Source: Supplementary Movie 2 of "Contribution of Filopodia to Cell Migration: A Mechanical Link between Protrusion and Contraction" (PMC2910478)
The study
The authors film living B16F1 mouse melanoma cells carrying pairs of fluorescently tagged actin-binding proteins, to examine filopodia and actin organisation at the leading edge during cell migration. They use "filopodia" broadly, for all peripheral parallel actin bundles: microspikes embedded in the lamellipodium, bundles projecting beyond it, and retraction fibres.

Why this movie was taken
It follows the leading edge of one cell on glass coated with 5 µg/ml laminin, with no drug treatment. The cell transiently co-expresses GFP-T-plastin (an actin cross-linking protein) and mCherry-actin. Left panel: GFP-T-plastin, greyscale; middle: mCherry-actin, greyscale; right: colour merge, T-plastin green and actin red, so overlap looks yellow. Widefield fluorescence, 100x oil objective, 37°C, one image every 30 s; 50 frames, so about 25 min. No clock or scale bar is visible in the frames supplied.

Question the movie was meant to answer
How do the number, position and motion of filopodia vary over time in a migrating cell, and how does the distribution of T-plastin compare with that of actin?

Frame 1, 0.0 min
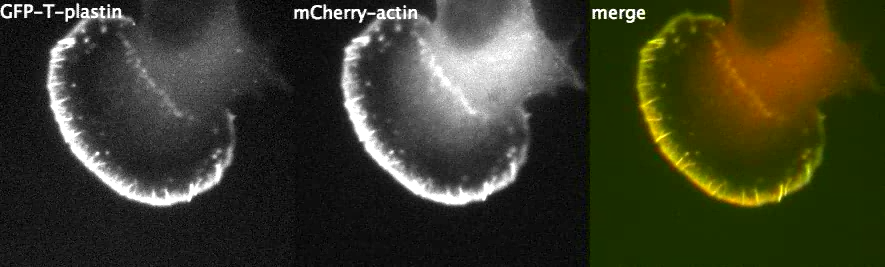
This melanoma cell is polarised, with a broad, fan-shaped front spread on laminin ahead of a thicker cell body, where the nucleus shows as a signal-poor oval. In such fronts, Arp2/3-branched actin polymerises against the membrane and pushes it outward, while adhesion to laminin through integrins gives the network something to push against. Some filaments are gathered into parallel bundles, and T-plastin cross-links neighbouring actin filaments and stiffens these arrays.

Here mCherry-actin and GFP-T-plastin both concentrate in a narrow, continuous rim, so the lamellipodium is already assembled. Many short bundles cross it roughly perpendicular to the edge, mostly embedded as microspikes rather than projecting beyond it. T-plastin fills the network between these spikes as well as the spikes themselves, but marks the spikes more strongly; actin is more even across the rim and also fills the cell body. The actin-weighted outermost fringe probably reflects the saturated display and a slight channel offset, not a zone of actin without T-plastin. Small puncta containing both proteins lie just behind the rim, possibly young adhesion-linked actin or remnants of bundles. A beaded actin bundle, weaker in T-plastin, runs across the front of the cell body, probably a contractile arc.

One frame cannot show protrusion; the coming frames will test whether spikes persist, drift sideways, merge or disappear as the edge moves.

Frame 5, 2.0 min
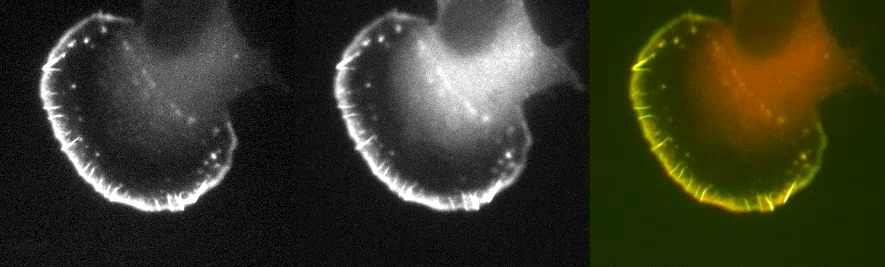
The cell is migrating as a whole: the front and its leading flank advance outward, and the cell body follows, the nuclear edge moving forward by about a tenth of a nuclear diameter. Actin assembly at the membrane is probably outpacing the retrograde flow of the network. Several puncta hold their place as the edge moves on, and one that lay close behind the rim fades. This supports substrate-anchored, adhesion-linked actin over material swept rearward, and shows that the field itself is not drifting.

The microspikes instead travel with the edge, implying continued elongation at their tips. A prominent one on the leading flank persists throughout, advancing while slipping sideways and changing its tilt. Such drift is expected when filaments oblique to the membrane grow within a bundle. Along the lowest part of the front, spikes become crowded and distinct by the end; new assembly or convergence could explain this.

T-plastin matches actin in these spikes, consistent with cross-linking during growth. Actin between spikes dims and the contractile arc weakens, suggesting thinning or disassembly, though a steady loss of focus contributes.

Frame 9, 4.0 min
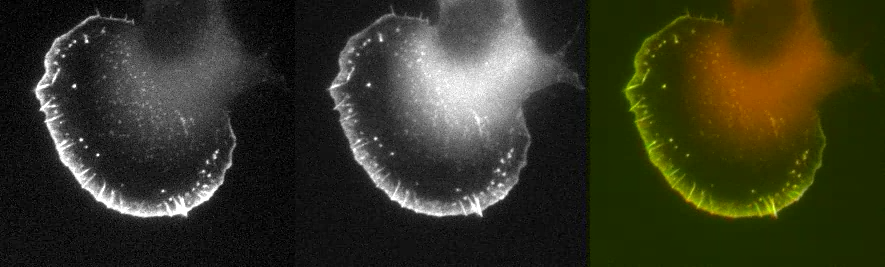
The front keeps advancing along its leading and lowest margins, the nucleus follows by a little over a tenth of its diameter, and the microspikes are being reorganised rather than simply carried forward. The prominent spike on the leading flank slides along the edge, and the membrane buckles inward beside it, leaving a pointed protrusion at its tip. Locally uneven assembly could explain this, with the stiff bundle supporting the tip. In the lowest cluster, several spikes give way to fewer that tilt together and converge at a slightly projecting tip. This favours lateral drift and merging, although some spikes could have dissolved. T-plastin stays along these bundles throughout, consistent with cross-linking converging filaments.

The puncta behind the rim hold position as the edge moves away, again suggesting substrate anchorage. The sudden speckling beneath the cell body is probably a focus shift toward the ventral surface, not a burst of assembly. The continuous arc is no longer visible; a short bundle remains there, so the arc has either disassembled or lies above this plane.

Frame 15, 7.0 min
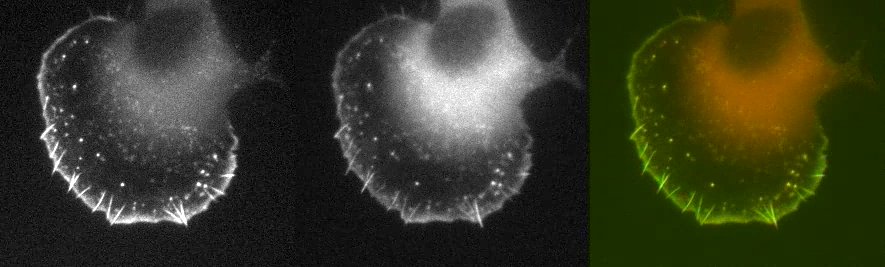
The spikes are now sliding along the membrane as well as riding outward with it. The lower flank keeps advancing, whereas the lowest margin nearly stalls, dipping inward between spikes before recovering, and the upper flank stalls or slips slightly back. Tips move the way they lean. Those on the flank slip toward the lowest margin, while a lowest-margin spike slips the opposite way. This fits oblique filaments growing against the membrane and translating sideways, rather than one flow sweeping all spikes along. The prominent flank spike tilts until it lies almost along the edge, leaving a smoother, spike-poor rim above.

Neighbours converge into V shapes at pointed tips, with straighter membrane between them, and several bundles lengthen inward. T-plastin remains sharp along them while actin in the rim drops by almost half. Whole-cell actin signal falls by less than a tenth, so mCherry bleaching is a minor part; continued cross-linking as the surrounding network thins fits better, with slight defocus contributing.

The stationary puncta turn over independently: one near the lowest margin brightens in place while another fades, supporting local assembly and disassembly at anchored sites.

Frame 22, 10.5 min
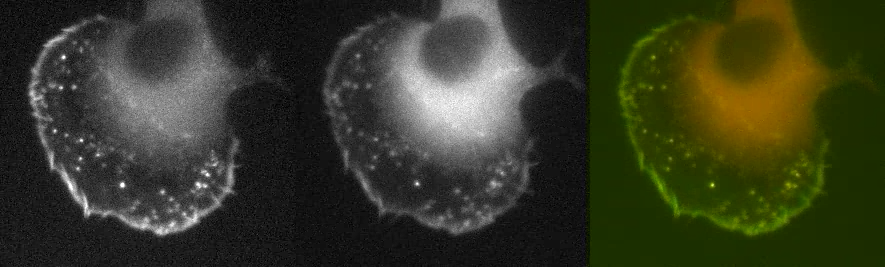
The cell clears most of the distinct microspikes from its lower flank and lowest margin while its lamellipodium persists, so continued rim assembly there does not require a dense array of spikes. Along the lower flank, whose advance stalls, the bundles lean progressively, then lie nearly along the edge and blend into a thicker T-plastin-rich band ending in a sharp corner. This favours lateral incorporation into the rim over disassembly in place, although some filaments may also have been lost. Higher on the flank, by contrast, a few short spikes standing across the rim appear after about 8.5 min, so spikes are being replaced elsewhere. Gradual softening of focus hides thin bundles and exaggerates the loss.

At the lower margin, the V-shaped pair closes into one bundle. The membrane beside it then withdraws while the tip stays nearly fixed, so the projecting bundle behaves more like a retraction fibre than a growing filopodium; it fades and vanishes by 10.5 min. The neighbouring fan condenses into a short clump and disperses as the lowest margin bulges outward.

Puncta multiply behind this bulge while an older bright one stays put, consistent with new anchored actin sites. The upper flank resumes advancing, so its stall was temporary.

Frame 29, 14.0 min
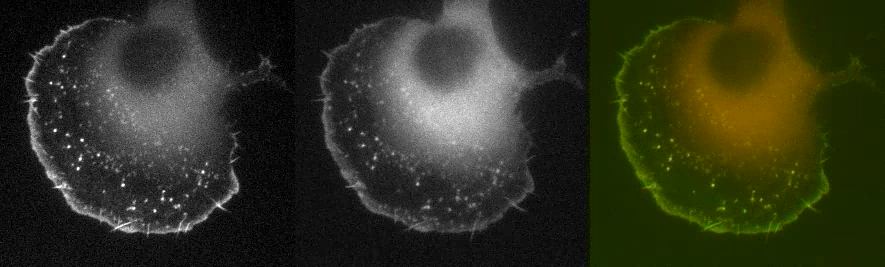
The lamellipodium keeps creeping outward and rounds off its outline, and the nucleus advances with it by about a sixth of its diameter. The sharp corner on the lower flank disappears as the concave membrane beside it moves forward, so assembly probably caught up where the edge had lagged. Early on, a bundle rich in T-plastin and actin brightens along the upper flank, lying almost parallel to the membrane, then weakens into the rim. This resembles the earlier sideways incorporation, although defocus accompanies the fading.

By 14.0 min many fine spikes cross or project from a narrow rim, with an oblique group at the lowest margin. Their abrupt, cell-wide sharpening coincides with refocusing, so it cannot be read as a burst of new filopodia.

T-plastin labels these spikes more crisply than actin, standing out from the neighbouring network about twice as strongly. Puncta also seem suddenly numerous for the same reason, but a long-lived one ahead of the cell body remains stationary, still consistent with anchorage.

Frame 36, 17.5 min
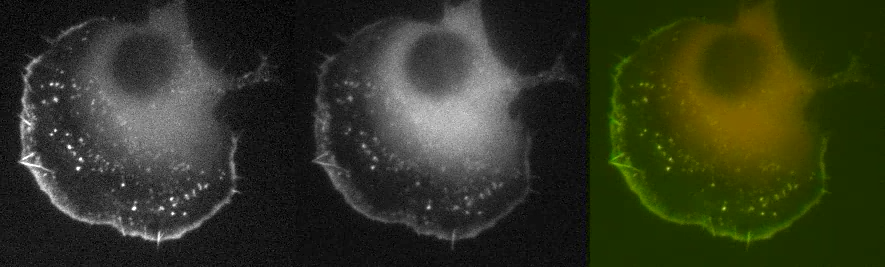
The leading edge keeps protruding while its spike population thins: the fine bundles crowding the lowest margin at 14.0 min are mostly gone within about two minutes, with the rim still sharp, so this looks like genuine turnover. One oblique bundle there tilts nearly parallel to the membrane and blends into the rim, again suggesting lateral incorporation.

On the flank, a short spike lengthens inward, then slides toward the upper flank while its neighbour's tip barely moves. By 17.5 min their tips meet in a V. This spike drifts opposite to most earlier flank spikes, so direction probably reflects each bundle's tilt rather than a shared flow. Consistently, a new bundle at the lowest margin, standing perpendicular to the edge, stays put laterally. It appears after the membrane there becomes pointed, and the neighbouring edge then fills out around it.

T-plastin remains prominent along these bundles, whereas actin marks them less distinctly. Several flank puncta hold position as the rim advances.

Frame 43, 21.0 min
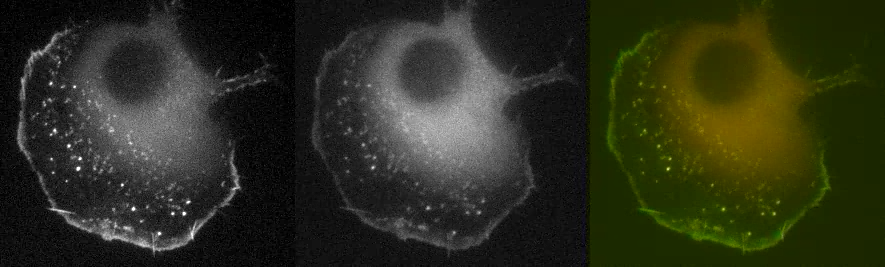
The lower-flank V closes and is then dismantled. By 18.5 min its arms have become one bundle, which briefly projects past the rim. Its tip moves outward while the edge at its base slips back by about a tenth of a nuclear diameter, so both growth and membrane withdrawal expose it. It then shortens from its inner end and is gone by 21.0 min, so its filaments are lost. Small puncta persist or appear near where that inner end lay, perhaps anchored remnants. The upper spike instead lengthens, slides toward the upper flank, tilts along the membrane and merges into the rim, so bundles are lost by two routes.

By 20.0 min a T-plastin-rich bundle lies almost along the edge at a new corner near the lower margin; its tip then pokes outward. The rim above it thins and straightens, suggesting locally weaker assembly, whereas the lower margin retains a broader network. The bundle may have condensed from existing rim filaments.

The nucleus keeps advancing, by about a seventh of its diameter, while bright puncta hold position, so the cell body follows the front and drift is unlikely. Some of the actin dimming is bleaching, but the flank rim loses T-plastin too, so network is being lost there.

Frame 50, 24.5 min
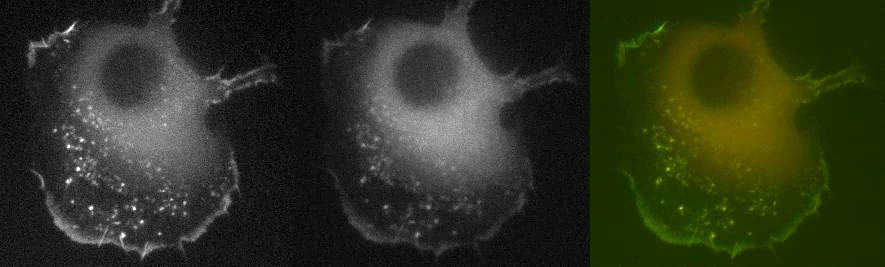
The leading edge splits into two separate fronts as the lamellipodium between them is dismantled. On the mid flank the rim collapses from about 21.5 min and a gap is open by 22.0 min; it then lengthens in both directions, toward the lower margin and toward the upper flank. Both T-plastin and actin leave this stretch together, while faint cytoplasm at first still extends close to the old outline and only gradually thins and draws back. Filament loss therefore leads, and membrane withdrawal follows. The sharp puncta behind the gap argue against whole-cell defocus, although the bare margin could also be lifting off the glass. Branched assembly has probably shut down locally, perhaps as Rac–Arp2/3 activity becomes concentrated elsewhere; in endothelial cells, T-plastin is likewise enriched where the edge protrudes rather than retracts (PMC7511357).

The lower front keeps a broad rim and still advances where it meets the lower flank, while its lowest margin becomes scalloped, with short spikes at the points. The upper remnant breaks into jagged, T-plastin-rich bundles, resembling ruffling or an edge losing support. The corner bundle shrinks into the rim by 22.0 min, so its projection was brief.

Bright puncta outlast the neighbouring rim, so their maintenance does not depend on a nearby lamellipodium. The nucleus still creeps forward, by about a tenth of its diameter, so any turn toward the lower front remains unproven.

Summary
On laminin, this melanoma cell maintains a fan-shaped lamellipodium, probably by Arp2/3-dependent assembly at the membrane, with T-plastin-rich bundles embedded in it. At 0.0 min the rim is continuous and crossed by many microspikes. Through about 7 min the front advances while spikes ride outward, slide sideways, tilt and converge. By 10.5 min several lower-flank bundles have leaned into the rim while short new spikes appear higher on the flank. Fine spikes are evident at 14.0 min, then thin at the lowest margin while the rim remains sharp. From 17.5 to 21.0 min, one V closes and is dismantled, and another spike merges into the rim. After 21.5 min the flank rim disassembles; a gap is open by 22.0 min and widens both ways, leaving separate upper and lower fronts by 24.5 min.

The nucleus advances steadily throughout, by roughly its own diameter in all. That is more than the front gains, so the body closes on its leading edge as the rear narrows into thin processes. Puncta behind the rim mostly hold position, some for more than ten minutes, suggesting anchorage.

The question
The movie answers this partly. Spikes turn over constantly, but the number of distinct bundles changes little when the cell is in focus: roughly 13 to 18 by one contrast measure from 4 min onward, with fewer at 10.5–13.5 min when focus is soft. They do become fainter. Focus drifts and is reset near 4, 14 and 21 min, and the early rim is saturated, so counts are approximate. Most are embedded microspikes; projection beyond the edge is usually brief. They move outward with the edge and drift laterally in either direction, generally the way they lean, ending by merging, incorporation or disassembly. In fibroblasts, drifting bundles likewise fuse from their tips (PMC7296148).

T-plastin and actin overlap in spikes, rim and puncta. T-plastin picks out the bundles about twice as sharply against the neighbouring network, whereas actin also fills the cell body strongly. Between 4 and 21 min the rim loses about half its T-plastin and three quarters of its actin. Whole-cell T-plastin signal stays level and actin falls by about a third, so bleaching alone does not explain this: the rim itself thins.

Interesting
Puncta containing T-plastin and actin outlast the adjacent rim (24.5 min). Their number rises as the lamella enlarges, but their density at matched focus stays the same. They could be adhesion-linked actin, podosome-like structures or endocytic sites. I am fairly confident of their persistence. TIRF with paxillin, cortactin or clathrin markers would separate these possibilities.

The flank rim loses both proteins from about 21.5 min before the faint cell outline withdraws much. This suggests local shutdown of assembly, possibly as a prelude to turning. The loss is clear; its cause is a guess. A Rac activity sensor, labelled Arp2/3 and longer filming would test it, and local photoactivation of Rac might restore the rim.

As the nucleus advances, the rear draws into thin, branched processes still carrying T-plastin (24.5 min). They may be retraction fibres held by old adhesions, with cross-linking helping them bear tension. I am moderately confident of retraction, but not of T-plastin's role. Adhesion markers, laser severing and T-plastin depletion could test both.

